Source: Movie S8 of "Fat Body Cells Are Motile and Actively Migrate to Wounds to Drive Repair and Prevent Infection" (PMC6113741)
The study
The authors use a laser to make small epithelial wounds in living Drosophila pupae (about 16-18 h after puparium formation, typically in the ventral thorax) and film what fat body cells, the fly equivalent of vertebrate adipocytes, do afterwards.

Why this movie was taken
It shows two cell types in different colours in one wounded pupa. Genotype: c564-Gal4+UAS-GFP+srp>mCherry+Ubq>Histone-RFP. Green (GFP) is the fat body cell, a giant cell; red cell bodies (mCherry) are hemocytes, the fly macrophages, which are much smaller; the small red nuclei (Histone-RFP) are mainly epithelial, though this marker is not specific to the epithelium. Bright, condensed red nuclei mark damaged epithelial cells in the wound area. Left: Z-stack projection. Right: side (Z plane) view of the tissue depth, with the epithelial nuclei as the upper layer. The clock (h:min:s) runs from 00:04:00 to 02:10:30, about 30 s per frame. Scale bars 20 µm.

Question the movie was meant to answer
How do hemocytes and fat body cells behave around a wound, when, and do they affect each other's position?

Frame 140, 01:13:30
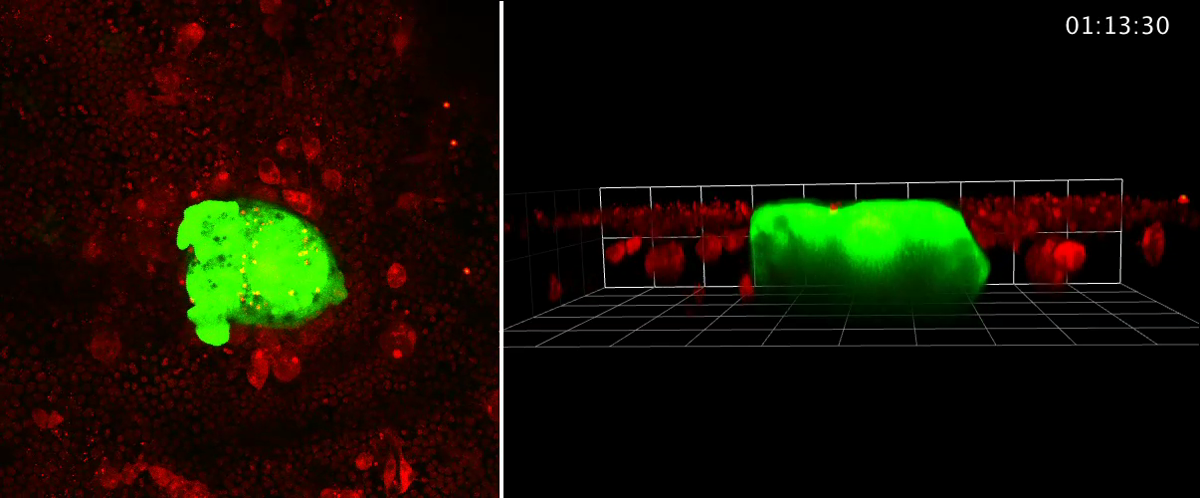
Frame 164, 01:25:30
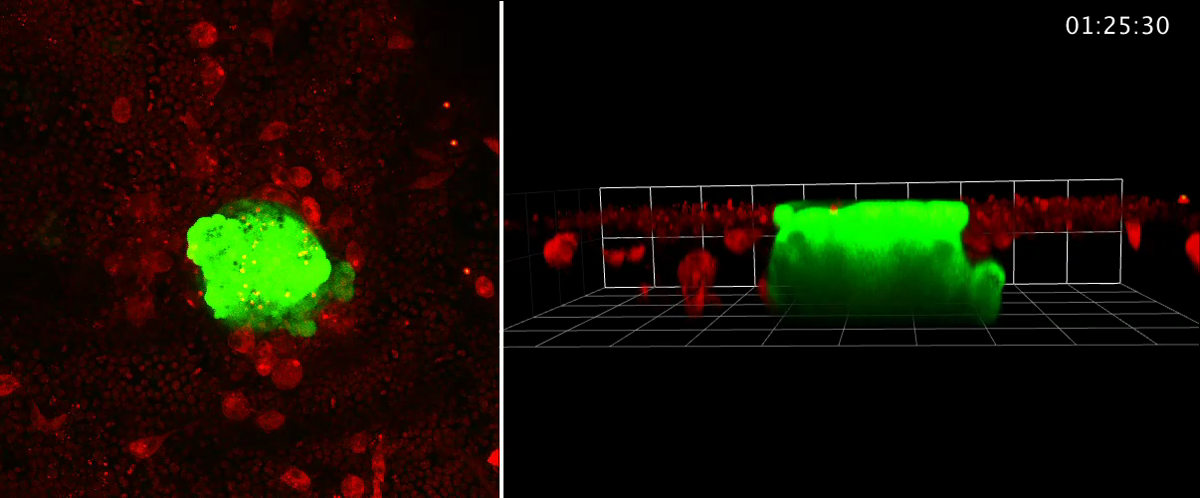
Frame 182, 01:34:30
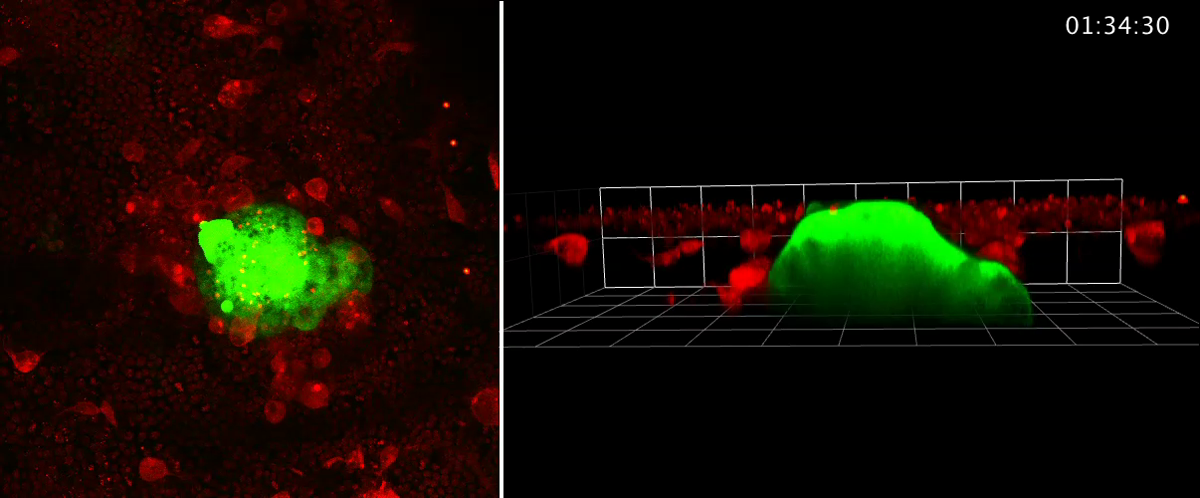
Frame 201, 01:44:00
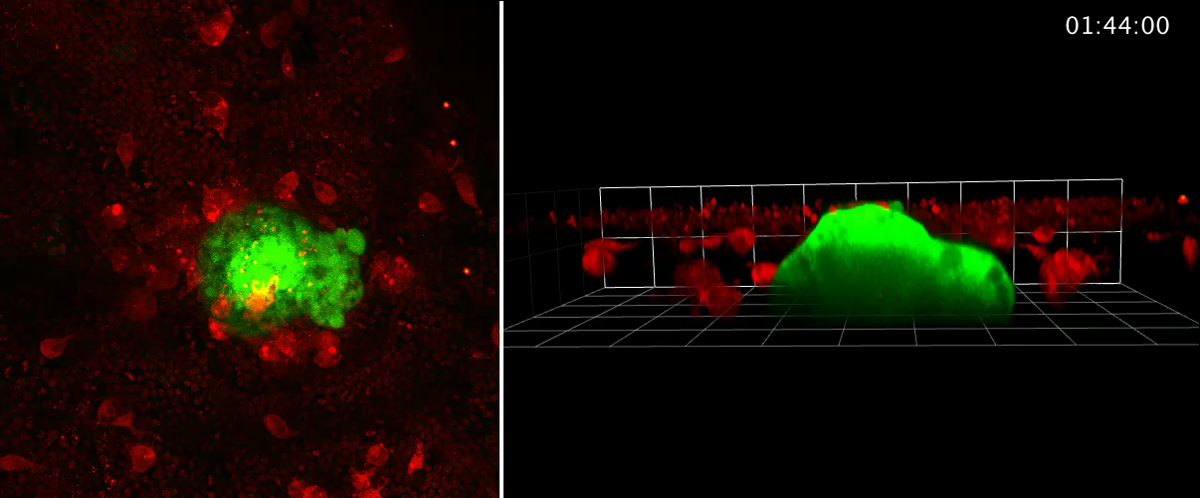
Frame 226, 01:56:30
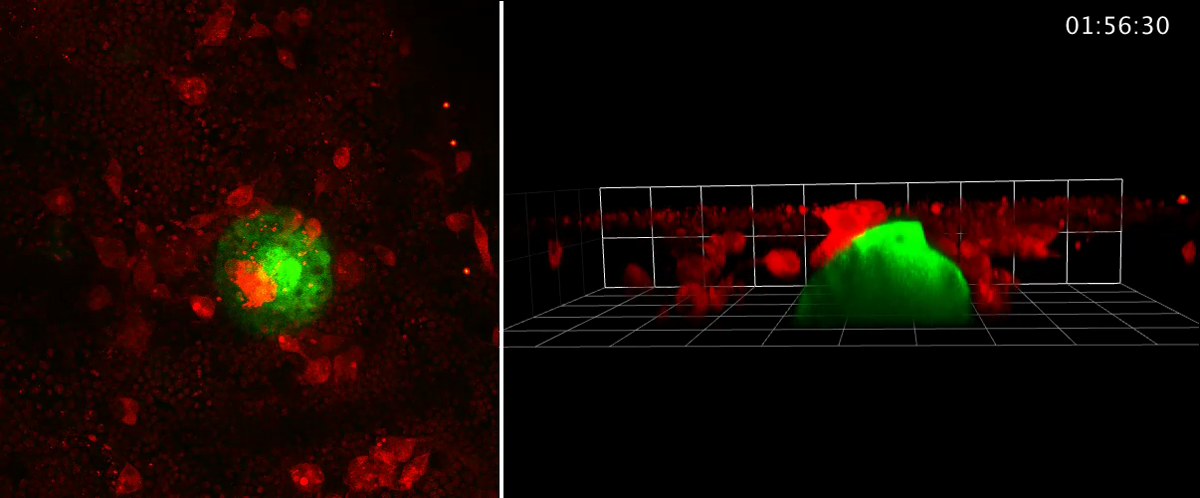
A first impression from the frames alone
The fat body cell appears to leave behind a bright GFP sphere, which vanishes where a hemocyte then sits. Seen: a small lobe at the lower rear edge of the cap (about 01:23:30-01:27:00) becomes a smooth, round GFP body a few micrometres across. As the cap retreats (frames 174, 181, 182, 188, 196) the sphere stays almost fixed relative to the epithelium, as bright as the cap, with only dim, deeper cell around it. At 01:41:30 a hemocyte lies just beside it. By 01:44:00 the sphere is no longer visible and hemocyte signal occupies nearly the same place. The notes do not mention it. Inference: it could be an anchored bleb left by failing adhesion, a shed cell fragment, or a still-tethered tip. Its loss could be engulfment (GFP dims in acidic phagosomes), bursting, retraction or masking. If it was shed and eaten, detachment involves membrane loss and hemocytes clear fat body material as well as epithelial debris.

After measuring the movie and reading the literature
Fat cell leaves a piece at the wound
In one film, as a giant fly fat cell withdraws from a wound a 6-micrometre ball of its contents stays at skin level for minutes and then vanishes between two frames 30 seconds apart, just before a touching immune cell moves into its place; whether the ball was ever fully cut off is not known.

The decisive test, a z-stack showing whether the sphere still had a neck, cannot be run on this projection, and its loss is a single event. Within that limit the observation is real.

A fat body cell plugs the wound with a bright cap at epithelial level and then withdraws. At the cap's lower-left edge one lobe does not follow. It rounds up by about frame 170, touches the cap until about frame 182 and is then a smooth disc about 6 um across, as bright as the cap. It stays within 2-3 um of its place while the cap shrinks beside it. It carries no hemocyte colour beyond green bleed-through. The gap to the cap is dimmer than both but not dark, so a faint thread could hide there.

The end is sharper than the first reader could see. The sphere is at full, clipped brightness in frame 197 and, apart from a faint residue, gone in frame 198. A hemocyte tip had been against its lower edge for about three minutes. A thin red process reaches the site in frame 198 and the hemocyte body only in frames 199-200. Green therefore disappears before the hemocyte covers the site, which rules out masking. No green appears in the hemocyte, and uptake with acidification takes minutes in fly embryo macrophages, so engulfment and quenching fits poorly. I favour rupture (about 45%) over retraction down a hidden neck (about 35%); the cap edge does not recoil, which weakens but does not exclude retraction. A causal role for the hemocyte is untested.

Is a piece left behind a one-off? In 1 of 5 other movies opened it is clear: in the large-wound clip of Movie S2, lobes remain at epithelial level while the cell withdraws from 03:38, become isolated by about 04:30-04:36 and persist at 04:56 with the cell deep or gone. They last at least 20 min, so such pieces need not burst. A second movie, mmc5, is a possible case. The small-wound clip shows a tethered shrinking cap without an isolated piece, and sampled frames of mmc8 show none.

The source paper reports blebs and detachment but, in the text and Figures 4-5 that I looked at, not shed pieces; I did not open the Fig S3 stills. Cells leaving vesicles or fragments behind is a known kind of behaviour; I found no report of it for fat body cells at wounds. Z-slices through frames 184-198, and more withdrawals with a membrane marker and separately coloured hemocytes, would settle both parts.

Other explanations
(a) Retraction down a vertical or dim neck into the deep cell, about 35%. For: the cell body lies under the sphere; other blebs in this movie change within a frame (frames 190-191); a faint residue (G 79 against a ring of 58) remains in frame 198; total green in a wide window rises by 57,000 units at 197-198, though changes of up to 176,000 occur between other frames. Against: no bridge brighter than its surroundings in 196-197, no shrinkage before the loss, stable shape for about 7 min (frames 183-197).
(b) Engulfment with GFP quenching, as the first reader suggested, about 10%. For: a hemocyte touches it for about 3 min and then occupies the site. Against: no green seen in the hemocyte and loss within 30 s; in fly embryo macrophages uptake takes about 5-7 min and maximal corpse acidification about 25 min (PMC7612538), a different stage and target.
(c) Pulled or washed out of the imaged volume, about 5-10%. Not excluded.
(d) Masking by the hemocyte: rejected; red is at baseline when green goes.
(e) Splice, focus jump or bleaching: rejected.
(f) A GFP-positive hemocyte or debris: unlikely, since it grows out of the cap and lacks mCherry. For the Movie S2 pieces this rests on continuity with the cap only, as there is no hemocyte marker.

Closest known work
Nearest paper opened: PMC6113741 (source): same cells and wounds; reports blebs and detachment. Left as new: pieces that stay at epithelial level after withdrawal (1 sphere here, several pieces in 1 Movie S2 clip).
PMC12148041 (opened, keyword passages): fat body cell swimming; only rare small blebs away from wounds; no passage returned reports shed pieces.
PMC7612538 (opened, passages): fly embryo macrophages and apoptotic corpses; used here as a timing test.
Search openings only: migrasome reviews PMC11473597, PMC9023195, PMC9786993 (migrating cells leave vesicles on retraction fibres that can rupture or be taken up; here about 6 um, from a lobe, no visible fibre); PMC3365896 (macrophage blebs acquired by lymphocytes); trogocytosis reviews PMC8850298, PMC7956485 (one cell nibbling another).

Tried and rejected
A first measurement at the wrong coordinates found no sphere; repeated with tracking. The wide-window green budget is uninformative: saturation and frame-to-frame changes of up to 176,000 units swamp the sphere's roughly 20,000. The side view cannot isolate the sphere. The red disc at the sphere is bleed-through. Results against my reading: gap not dark, faint residue in frame 198, Movie S2 pieces outlasting 20 min, no isolated piece in the small-wound clip or in sampled mmc8 frames.

